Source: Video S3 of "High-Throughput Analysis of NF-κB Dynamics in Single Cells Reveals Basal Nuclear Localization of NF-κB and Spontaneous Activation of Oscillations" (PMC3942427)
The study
The authors film mouse embryonic fibroblasts from a GFP-p65 knock-in mouse, in which the NF-κB subunit p65 is tagged with GFP at its normal expression level. They build software to measure, in many single cells, the share of p65 in the nucleus over time, with or without TNF-α. Nuclei are normally found and tracked with the live DNA dye Hoechst 33342 (50 ng/ml).

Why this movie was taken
It belongs to a set of four recordings (stained and non-stained cells, Hoechst and GFP channels) used to check whether the dye and its imaging harm the cells. This one is the Hoechst channel (405 nm laser, shown in blue) of cells that did not receive the dye; GFP-p65 is not displayed. Single panel, Leica SP5 confocal, 20× objective, open pinhole (optical slice about 10.7 µm). Total time 15 h; the methods give one image every 6 min, which fits the 150 frames. No clock or scale bar is visible in the frames seen; whether TNF-α was added is not stated for this movie.

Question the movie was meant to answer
What signal, if any, is recorded in the Hoechst channel without the dye, and how do these control recordings compare with those of stained cells?

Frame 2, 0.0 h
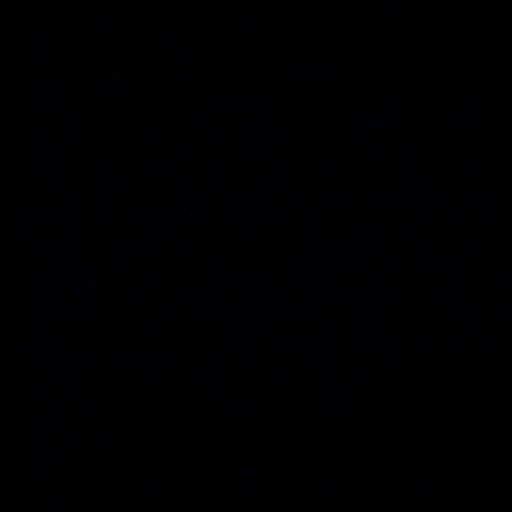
These are mouse embryonic fibroblasts, flat, crawling cells that carry the NF-κB subunit p65 fused to GFP at its natural expression level. In resting cells, IκB proteins hold most p65 in the cytoplasm. When TNF-α binds its receptor, the IKK kinase marks IκB for destruction and p65 enters the nucleus, where it switches on genes that include IκBα; the new IκBα then carries p65 back out, so its location can oscillate. Following this requires knowing where each nucleus is, which Hoechst normally shows by brightening when it binds the minor groove of DNA. The same binding, together with violet light, could stress cells or disturb division, so these fibroblasts received no dye and serve as the control.

At the start, the undyed cells give almost no signal under 405 nm light: no nucleus stands out as an oval, and only barely detectable patches lie scattered over the field. Chromatin itself hardly fluoresces here, so dark nuclei are expected. The patches are probably weak autofluorescence, for instance from NAD(P)H or lysosomal material, although noise and compression could produce them too. The darkness does not mean cells are absent or unhealthy; cell number, viability and p65 position cannot be read from this channel.

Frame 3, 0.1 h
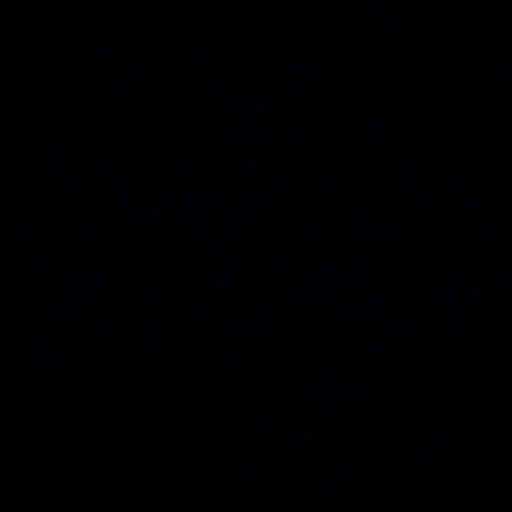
The undyed fibroblasts give off a trace of light of their own under 405 nm, though no nucleus has emerged. In the paired GFP recording of the same field, 12 of the 15 strongest patches here lie on cells, which cover only about a fifth of the area. Their outlines break up and re-form within six minutes because the signal sits at the floor of the compressed image, so that turnover is not cell movement. This supports the first guess of autofluorescence, although GFP-p65 weakly excited by violet light would sit on the same cells.

The background also creeps up: the part of the field lifted above black grows from about a quarter to a third. It rises between cells too, so the medium, detector or encoding explains it better than a cellular response. Stress from the violet light cannot be read from this channel.

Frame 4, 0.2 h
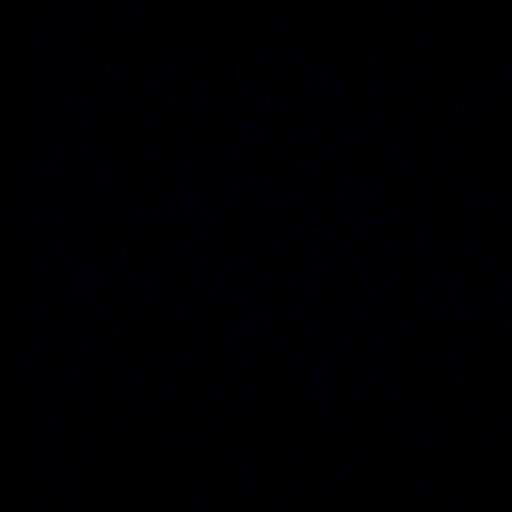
The undyed fibroblasts keep the same weak signal, and no nucleus stands out. Of the 15 strongest patches, 14 lie on cells in the paired GFP recording, and the broader, roundish one belongs to a large, well-spread fibroblast. Recurrence in the same place is therefore what cells that barely move in six minutes should give, and debris is not needed to explain it.

If the signal is autofluorescence, perinuclear cytoplasm is a likelier source than chromatin, because endogenous fluorescence comes largely from mitochondria and lysosomes (PMC3284545). NAD(P)H, named earlier, absorbs best near 340 nm and only weakly at 405 nm, so lysosomal pigment or flavins may contribute as much. The background between cells goes on rising, now lifting about half of the field, without the cells gaining contrast against it.

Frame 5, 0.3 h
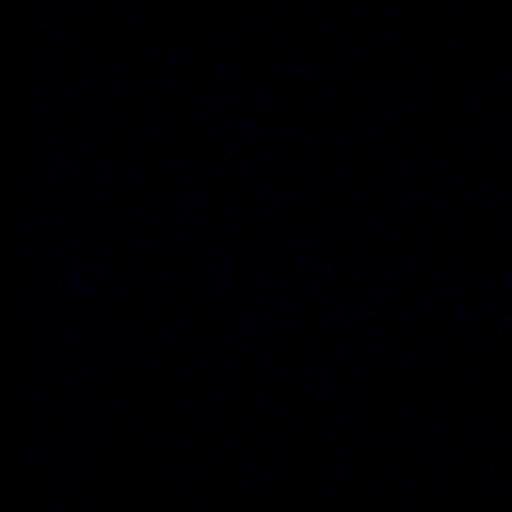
The undyed fibroblasts show no response of their own, and no nucleus emerges, as expected when nothing fluorescent is bound to their DNA. The faint patches again change shape and re-form, yet 13 of the 15 strongest lie on cells in the paired GFP recording. Their turnover comes from a signal too close to the detection limit to be drawn steadily, over cells that are themselves nearly still. The broader patch, now more broken up, still sits on the same large spread fibroblast, so its ragged outline does not mean the cell changed shape.

The background continues its climb, lifting a little more than half of the field, while the cells' excess over it stays the same. A build-up of NAD(P)H or lysosomal pigment inside cells should raise that excess, so this rise is probably not metabolic.

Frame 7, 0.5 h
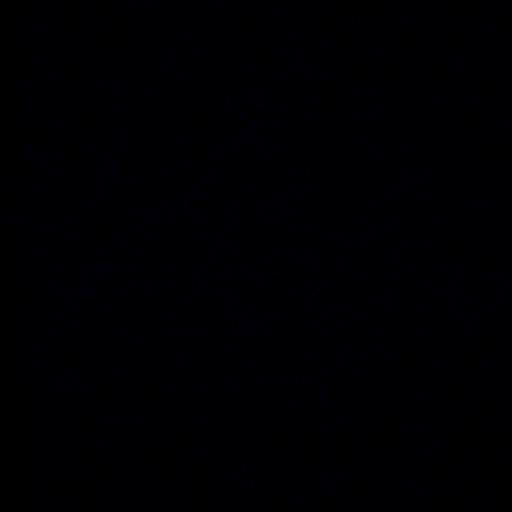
The undyed fibroblasts stay without nuclei at half an hour, while the background around them takes its largest step so far: the lifted part of the field grows from about half to nearly nine tenths. The step covers empty dish as well as cells, and a similar early rise occurs in the recordings of stained cells and in the GFP channel. It therefore comes from something shared, such as the medium, detector or encoding, and is neither DNA fluorescence nor a reaction to violet light. The stronger patches still lie mostly on cells.

GFP-p65 itself is another candidate for those patches, since some GFP variants absorb a little violet light. In other TNF-α-treated knock-in fibroblasts p65 enters the nucleus and often oscillates (PMC2747007). In the paired GFP recording the nuclei stay darker than the cytoplasm, so p65 is not visibly entering them here.

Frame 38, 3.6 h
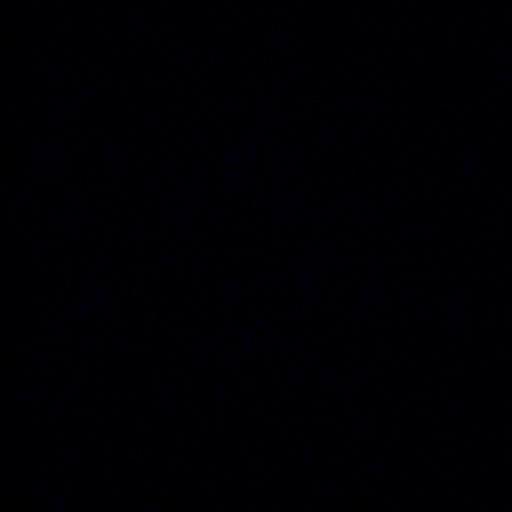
The undyed fibroblasts still show no nuclei after 3.6 hours, so repeated 405 nm exposure has not produced a DNA-like signal in them. The faint haze now covers nearly the whole field. Most of its rise came within about the first hour and it has since slowed, while the cells stand out from it by about as much as at the start. That argues against steady accumulation of lysosomal pigment.

The stronger patches lie on cells (13 of 15), and their small offsets from half an hour reflect slow crawling: in the stained sister field, nuclei shift by only about two thirds of a nuclear diameter in 3.6 hours. One of the stronger patches, just below mid-field, belongs to a fibroblast that has rounded and, in the paired GFP recording, appears to be splitting in two. Rounding stacks the same cytoplasm into a thicker body, which probably makes its trace signal easier to see.

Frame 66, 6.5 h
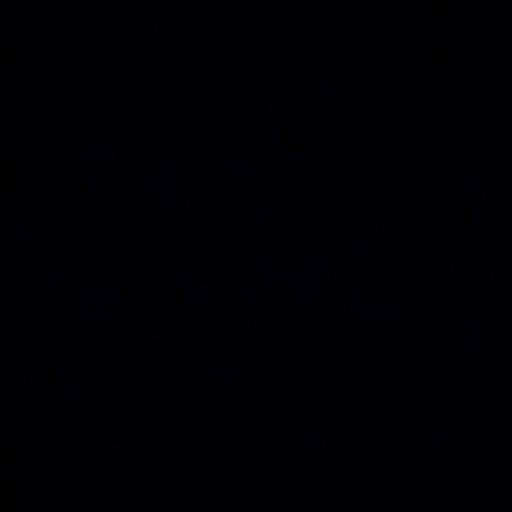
The undyed fibroblasts keep the same weak signal between 3.6 and 6.5 hours. After about 65 rounds of imaging their DNA is still dark, so violet exposure alone creates nothing that could be mistaken for Hoechst staining. Neither the haze nor the cells' excess over it rises, which gives no support to a build-up of lysosomal pigment, although a rise below the detection limit would be missed.

The stronger patches of 3.6 hours have moved or been replaced, but they still mark cells: 14 of the 15 strongest lie on fibroblasts in the paired GFP recording. Most of the changed pattern is flicker over living cells that crawl, spread and round up, and neither debris nor noise alone would keep landing on cells. In a dyed culture condensing chromosomes or shrunken nuclei would be recognisable here; without dye a faint smear of cytoplasm cannot show them.

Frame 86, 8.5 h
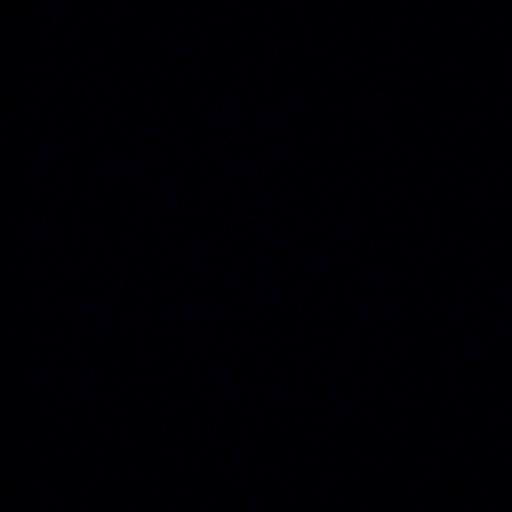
The undyed fibroblasts show no nuclei at 8.5 hours, after about 85 rounds of imaging. The haze is unchanged since 6.5 hours, and the cells' excess over it is steady, so there is still no sign of lysosomes or flavins gaining fluorescence across the culture.

The stronger patch near mid-field that keeps its place over these two hours is a living cell and not debris. In the paired GFP recording a long, spread fibroblast lies there at 6.5 hours and has drawn itself in at 8.5 hours, probably to divide. Staying put is no mark of debris here, because these fibroblasts are slow: in the stained sister field nuclei typically move less than half a nuclear diameter in two hours. A second cell nearby has also rounded up. All 15 of the strongest patches lie on cells, yet none outlines a nucleus.

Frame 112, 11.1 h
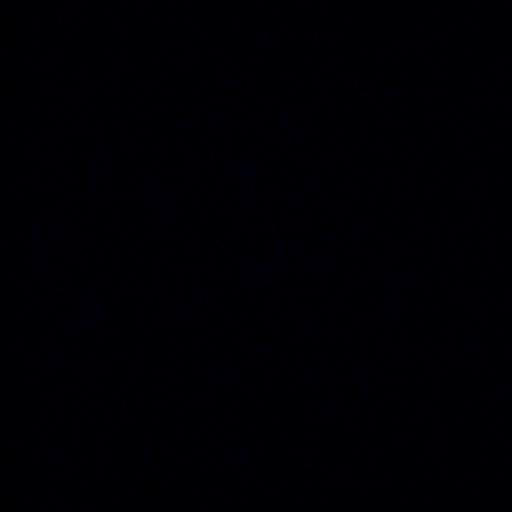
One undyed fibroblast collapses into a compact body above mid-field and becomes the clearest spot in this channel. In the paired GFP recording it shrinks between one image and the next at about 9.8 hours, and a spot appears here at its position at 9.9 to 10.0 hours and persists to 11.1 hours. It does not split or spread again, unlike its dividing neighbours, so it is probably dying. Packing mitochondria and lysosomes into a smaller, thicker body would concentrate their autofluorescence; GFP-p65 brightens there too and may contribute. A second cell, near the edge of the field, shrinks in the same way at about 10.9 hours.

The mid-field patch of 8.5 hours fades soon afterwards because that cell divides and its daughters flatten. No nucleus appears and the general haze does not rise, so these are events in single cells and not a culture-wide response to violet light.

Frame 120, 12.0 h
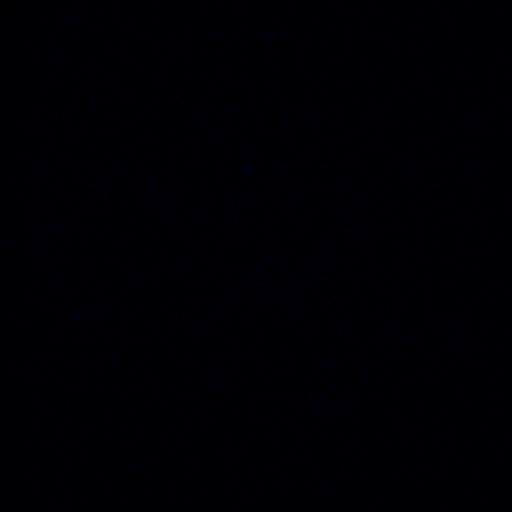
The shrunken fibroblast above mid-field keeps its place throughout these 54 minutes as a small, steady spot, most distinct at 12.0 hours. In the paired GFP recording it remains a compact, bright body that neither divides nor re-spreads, so it is probably a dying cell and not debris. The fainter spot near the edge of the field is the second shrunken cell, which has lost its extensions and rounded off. Both stand out because their cytoplasm is concentrated, and the last gain in contrast is within the usual flicker.

Elsewhere the faint patches that seem to turn over still fall mainly on living fibroblasts (13 of 15), which give the same trace as before. The haze has not risen and no nucleus is visible. Two deaths in one field do not show that violet light is harmful; that needs counts from many cells with and without exposure.

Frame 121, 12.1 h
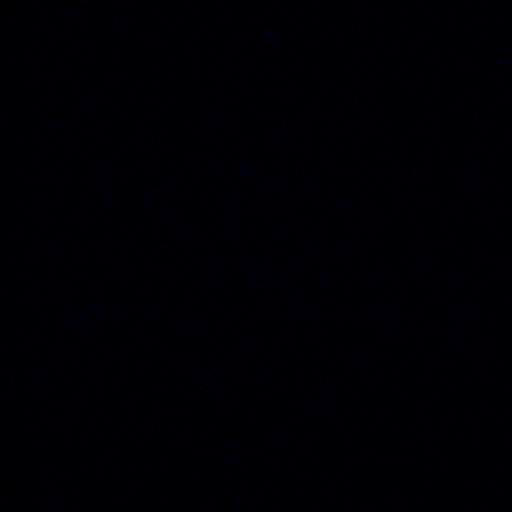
The undyed fibroblasts show no visible change over these six minutes, and still no nucleus appears. The shrunken cell above mid-field holds its place but looks more diffuse. Its total excess is the same as at 12.0 hours, so the sharper look then was flicker and not a lasting gain in pigment.

The second shrunken cell, near the edge of the field, also stays put. The patch toward one side that recurs slightly displaced and broken up belongs to a large, well-spread living fibroblast in the paired GFP recording, and its ragged form comes from the compressed image and not from crawling. Most other strong patches also lie on cells (14 of the 15 strongest). For the control, what these cells emit is real but very weak, and it follows cytoplasm and not DNA, so it cannot be taken for Hoechst-stained nuclei.

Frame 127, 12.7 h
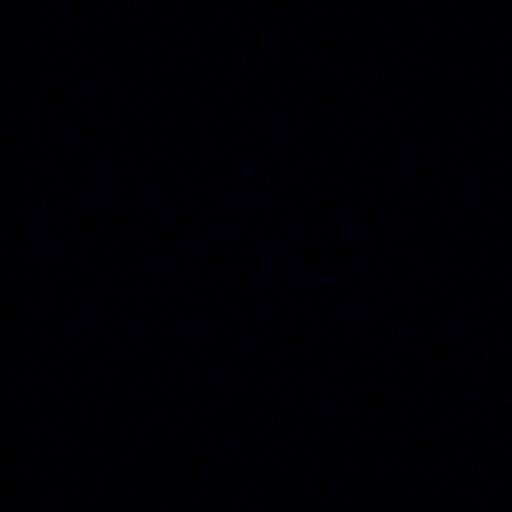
The shrunken cell above mid-field probably loses the integrity of its membrane in this interval. In the paired GFP recording its GFP-p65 drops sharply from one image to the next at about 12.2 hours, as expected when soluble protein leaks out; dying apoptotic cells typically become permeable and release macromolecules in this way, known as secondary necrosis (PMC8720079). Its spot in this channel does not drop with it. Most of that light is therefore not GFP leaking across but autofluorescence of material that stays behind, probably in organelles.

The large fibroblast toward one side has rounded into a smooth ball by 12.6 hours, probably entering mitosis, while its patch persists. The compact spot just beyond mid-field lies on a spread living cell whose trace happens to be drawn strongly now. No nucleus appears, and the haze shows no rise.

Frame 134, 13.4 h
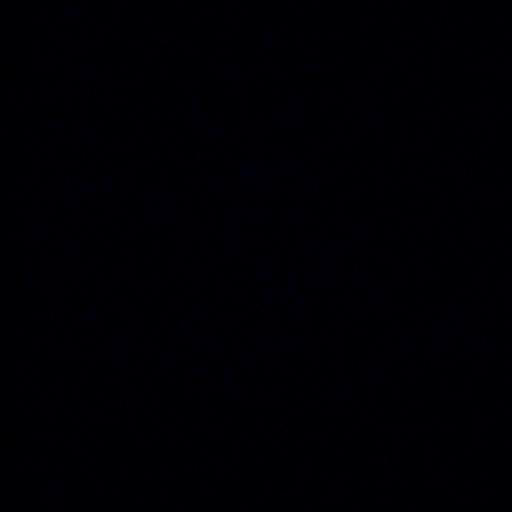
The second shrunken cell, near the edge of the field, follows the first: in the paired GFP recording it abruptly loses much of its GFP-p65 at about 13.4 hours, roughly two and a half hours after it shrank, while its spot here stays about as strong. Two cells behaving alike strengthens the reading that these spots are the autofluorescent remains of dying cells and not debris. The spot above mid-field also holds steady without gaining, so no pigment is accumulating in it.

The fibroblast that rounded up toward one side stays spherical for about half an hour and then begins to reshape, as a cell leaving mitosis would; its faint patch persists. The compact spot just beyond mid-field is gone by 12.9 hours, although the cell beneath it remains, so its brief prominence was flicker. No nucleus has emerged and the general background is unchanged.

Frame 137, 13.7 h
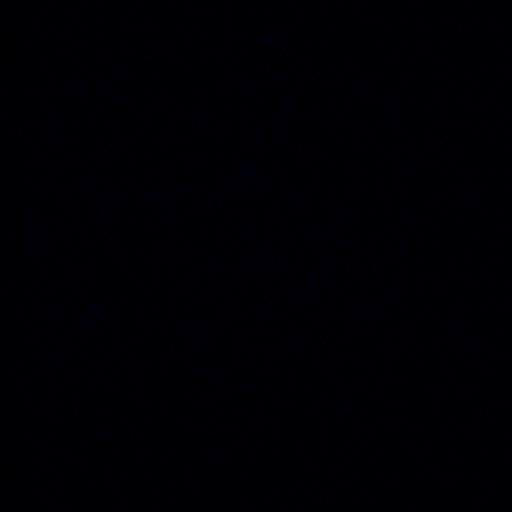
A fibroblast toward one side completes its division: in the paired GFP recording two adjoining daughters are clear by 13.7 hours where one rounded cell had been. In this channel the event leaves only a persistent, broken-up patch, and without Hoechst neither the chromosomes nor the new nuclei can be seen. A cell that has spent about fifteen hours under repeated violet imaging can therefore still divide.

The two dying cells, above mid-field and near the field's edge, keep their places without strengthening. The loose cluster just beyond mid-field disappears here although living cells still occupy that area, so its loss is flicker in a trace signal. The overall background has not risen, and there is no late build-up of autofluorescence across the culture. Living fibroblasts are dim in this channel but not wholly invisible: most of the strongest patches still lie on them.

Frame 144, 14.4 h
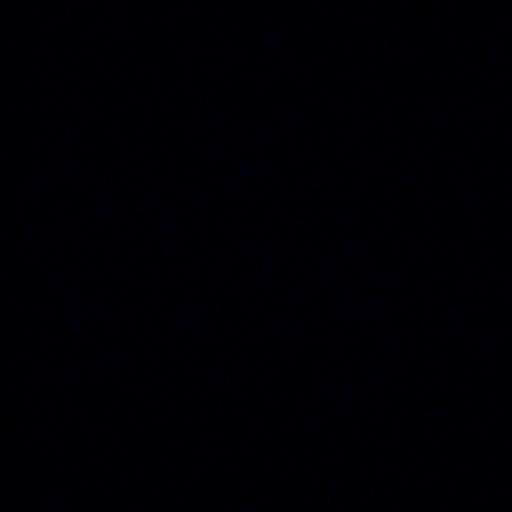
The undyed fibroblasts show no nuclei and no culture-wide rise in autofluorescence over these 42 minutes, so nearly a full recording of violet exposure has not made their DNA resemble Hoechst-stained chromatin.

The dying cell above mid-field almost fades at 13.8 hours and is back in the next image, which is flicker, since its body remains unchanged in the paired GFP recording. It has now marked the same place for more than four hours. The second dying cell near the edge also stays put. Toward one side, the broken-up patch gives way to a compact one slightly farther out because the cell there has just divided: its two daughters have settled side by side, each again with p65 kept out of a dark nucleus, and the compact patch lies on one of them. This is a real change in the cells, not chance replacement of noise.

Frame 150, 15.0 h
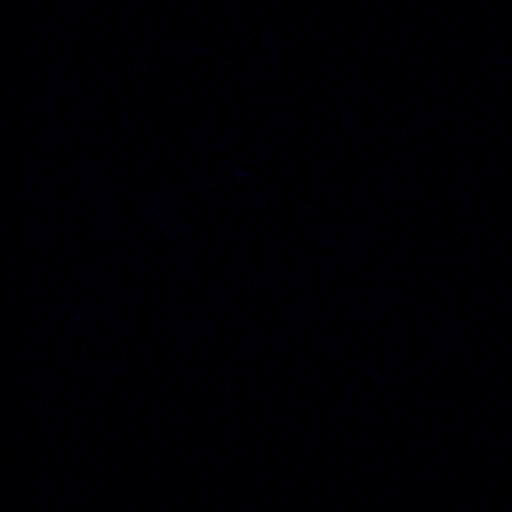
The undyed fibroblasts end the 15 hours with no nucleus visible. After about 150 rounds of imaging their chromatin has gained no detectable fluorescence, and the cells' excess over the background is no higher than at the start, so autofluorescence has not built up across the culture. The trace they do give follows perinuclear cytoplasm and dips over the nucleus, so it offers no nuclear outline against which to measure p65's share.

The dying cell above mid-field looks sharper at 15.0 hours, but its total signal is not higher, so this is flicker. The second one near the edge also persists. These compact bodies are the only spots that could be mistaken for small nuclei, and they are far dimmer than Hoechst-stained ones.

Nuclei seen in stained cells at matched settings can therefore be credited to Hoechst. Whether dye or violet light harms cells needs division and death counts from the GFP recordings.

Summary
In these fibroblasts IκB holds p65 in the cytoplasm until a signal such as TNF-α leads to its destruction. p65 then enters the nucleus and induces new IκBα, which carries it back out. Measuring this cycle requires a nuclear outline, normally supplied by Hoechst bound to DNA. The undyed cells provide none at any time from 0.0 to 15.0 h, over about 150 rounds of imaging.

They are not wholly dark. At most times 12 or more of the 15 strongest patches lie on cells in the paired GFP recording (Video S4), which cover only about a quarter of the field. Averaged over many cells, the signal forms a ring around the nucleus. The background rises quickly in the first hour and is nearly level from about 3.6 h; the cells gain no contrast against it. Two fibroblasts shrink, at about 9.8 and 10.9 h, and become the steadiest spots, above mid-field and near the field's edge. Another rounds up at about 12.6 h and has divided by 13.7 h, leaving only a broken patch here.

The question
Without dye, the Hoechst channel records a diffuse background and a trace of cytoplasmic signal, but no nuclei. In the recording of stained cells (Video S1) 57 to 59 distinct nuclei are found throughout, more than a hundred times brighter on the displayed scale than the trace from unstained cells. If the settings and display scaling match, which the movies cannot show, those nuclei can be credited to Hoechst.

This channel does not test whether dye or imaging causes harm. The paired GFP recording shows unstained cells crawling, dividing and in at least two cases probably dying, with cells increasing from about 38 to about 50 by eye. The stained field also contains rounded and dividing cells. One field of each, at different densities, is too little to compare rates.

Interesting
1. The early background rise also occurs in the stained field and in both GFP recordings, and between cells as well as on them. It is therefore neither Hoechst nor a cellular response; medium, detector or encoding remain possible. Confidence is high that it is not cellular. Raw intensities from cell-free medium would identify the source.

2. The two shrunken cells abruptly lose much of their GFP-p65 about two and a half hours after shrinking (12.2 and 13.4 h), probably as their membranes give way, as in secondary necrosis (PMC8720079). Their spots in this channel do not fall with it, so most of that light is probably autofluorescence of retained organelles and not GFP. Confidence is moderate: only two cells, very weak signal. A membrane-impermeant death dye and an emission spectrum would test it.

3. In living cells autofluorescence and a small GFP leak remain inseparable, since both follow the cytoplasm. Autofluorescence is usually strongest in mitochondria and lysosomes (PMC3284545). Cells without GFP-p65 would separate the two. In the paired GFP recording nuclei are darker than cytoplasm at every time sampled, so no synchronous p65 entry, as TNF-α would give, is seen in this field.

